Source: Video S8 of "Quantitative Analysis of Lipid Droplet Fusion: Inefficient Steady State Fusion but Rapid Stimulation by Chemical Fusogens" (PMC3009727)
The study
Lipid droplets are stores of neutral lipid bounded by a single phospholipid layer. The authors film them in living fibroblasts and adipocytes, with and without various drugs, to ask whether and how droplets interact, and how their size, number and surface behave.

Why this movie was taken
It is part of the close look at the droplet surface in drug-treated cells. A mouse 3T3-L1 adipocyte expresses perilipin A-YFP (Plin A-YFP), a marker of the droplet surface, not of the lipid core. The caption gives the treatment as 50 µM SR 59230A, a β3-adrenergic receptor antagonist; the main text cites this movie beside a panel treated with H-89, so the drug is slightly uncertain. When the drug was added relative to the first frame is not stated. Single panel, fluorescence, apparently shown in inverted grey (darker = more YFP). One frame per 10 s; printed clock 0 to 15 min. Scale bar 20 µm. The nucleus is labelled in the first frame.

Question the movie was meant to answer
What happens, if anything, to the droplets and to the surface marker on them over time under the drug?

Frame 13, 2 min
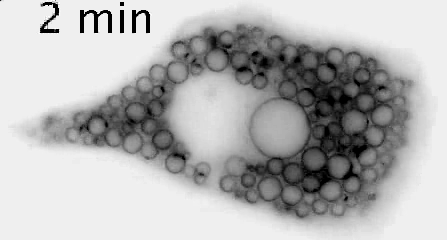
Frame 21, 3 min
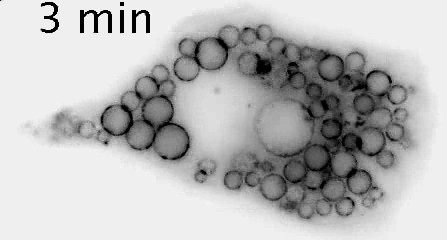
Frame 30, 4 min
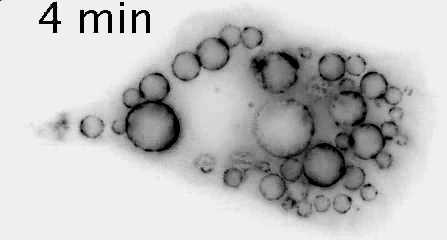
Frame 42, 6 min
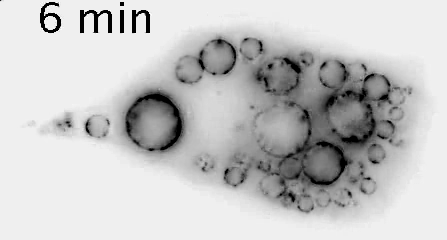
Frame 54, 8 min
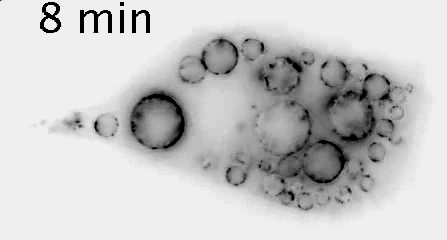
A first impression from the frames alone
The coat may stiffen between about 3 and 4 min: an early product gets a nearly even rim, later ones keep fixed crescents. Seen: the three-droplet merger at frames 21-22 gives a dense rim that is fairly even all round within one frame. On the same droplet, the mergers at frames 27-30 and 33-35 leave one-sided arcs that do not relax for the rest of the movie. Inference: perilipin mobility in the monolayer may fall sharply as the treatment proceeds, like a fluid film becoming gel-like. That could also help explain why fusion stalls afterwards. Alternative: three partners arriving from different sides produce an even rim without mixing.

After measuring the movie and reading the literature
No sudden stiffening of the droplet coat seen
One early merged fat droplet looked evenly coated largely because its image was saturated, and three of four other droplets followed before or around the same time already kept one-sided coat patches, so this single-cell movie does not show the coat stiffening between 3 and 4 minutes.

Two limits come first. Coat mobility was not measured and cannot be from this file, and the early-even claim rests on one three-way merger in one cell.

The first reader saw that early product with an even rim and later ones with fixed crescents, and inferred stiffening between about 3 and 4 min. The mergers and the late fixity are real: the rim profile at frame 34 still correlates 0.93 with frame 95.

The even rim is the weak link. In frame 22, 82% of angles are near display black, and brightening and clipping a plainly uneven late rim makes it as even. On arcs away from neighbours, frame 22 is already unequal (ratio 1.15), though less than later. The inequality then grows, to 1.37 at frame 28 and 1.46 after the next merger. A mixing fluid coat would do the reverse.

Nor are early rims generally even. Three of four early droplets followed by hand keep a one-sided arc, for 30 to 90 s. All three arcs lie at contacts, where overlap could help. The fourth arc broke up between frames 20 and 22 while its droplet went on fusing, which counts against my reading. Automatically found crescents keep a median 1.04 of their amplitude over 30 s at frames 7-20 (78 droplet-frames) and 1.02 at 37-90 (74), with no step; but losses above 20% fall from 10-18% to 0-3%. In Video S7 two one-sided arcs appear and last (2 of 2 measured), though its clock and drug may differ.

One trend survives: fine rim texture becomes more persistent, in nearly still droplets from 0.50 at frames 18-20 to 0.97. Contacts, fusion and patch contrast change over the same time, so a gradual loss of mobility is possible but untested.

The best explanation is a coat already patchy before these mergers, with products inheriting the patches. The source paper reports patches before fusion and structures fixed at the fusion site for over 30 min, perhaps flaps of membrane. Its Fig. 4b, apparently this cell, shows the uneven rim at 5 min and an arc at 30 min; Fig. 4c shows directional coat loss over 100 s elsewhere, so the coat is not wholly frozen. PLIN1 domains and an immobile Plin4 coat are known. I found no report of a timed switch, and this movie gives no good evidence for one.

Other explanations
1. Sudden stiffening at 3-4 min, about 5%. For: frame 22 more even than 29 or 34 (ratio 1.15 against 1.46, 1.41), one early arc broke up, texture memory rises across frames 18-27. Against: 3 of 4 early droplets keep arcs, median retention has no step, the inequality of the frame-22 product grows rather than relaxes.
2. Gradual loss of coat mobility over about 3-7 min, about 20%, possibly alongside the best explanation. For: texture memory rises even in nearly still droplets, and crescents losing over 20% fall from 10-18% to 0-3%. Against: median displacement falls from 2.7 to 0.5 px, contacts and fusions cease, tracking is worse early, and patch contrast rises and itself raises correlation.
3. Three partners from different sides give an even rim without mixing (first reader's alternative): compatible and part of the best explanation; 1 event, so untested.
4. Arcs are folds or flaps of excess monolayer (the paper's suggestion). For: dark caps at entry sites, volume kept while area is lost. Against: patches also precede fusion. Needs a lipid dye.
5. Overlap of two rims at contacts. Could explain arcs a-c; cannot explain the broad arc on the isolated final droplet after frame 34.

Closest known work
Nearest: PMC3009727 (source, opened): same movie, patches before fusion and fixed at the fusion site. What remains beyond it here is only a negative: no support for a timed switch. PMC5678101 (opened, passages): PLIN1 in primary human adipocytes forms micrometre domains (median 5.2 um), dispersed by isoprenaline or methyl-beta-cyclodextrin; same segregated coat, but no fusogen or fusion. PMC8064757 (opened, passages): Plin4 helix on oil shows no lateral FRAP recovery in 5 min, while other perilipin helices, Plin1 included, are dynamic; different protein or fragment, no drug switch; it makes an immobile Plin1 coat unexpected rather than expected. PMC11413419 (opened, passages): perilipin sorting by surface tension, not mobility after fusion. PMC11736840, PMC5474033 (listings only): interfacial films in emulsions, analogy only.

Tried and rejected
Peak darkness as evenness: 82% of frame-22 angles clipped. Wide band (5 px each side): includes neighbours, so replaced by a narrow band on neighbour-free arcs; the right arc is still saturated there, so ratios are lower bounds. Rim memory against clock: confounded by fusion, so repeated on nearly still droplets, where the trend remains. An automatic contact-free crescent test was not done; the one free-edge early arc is by eye. Diffusion constant: not claimed. S5/S6 too coarse.

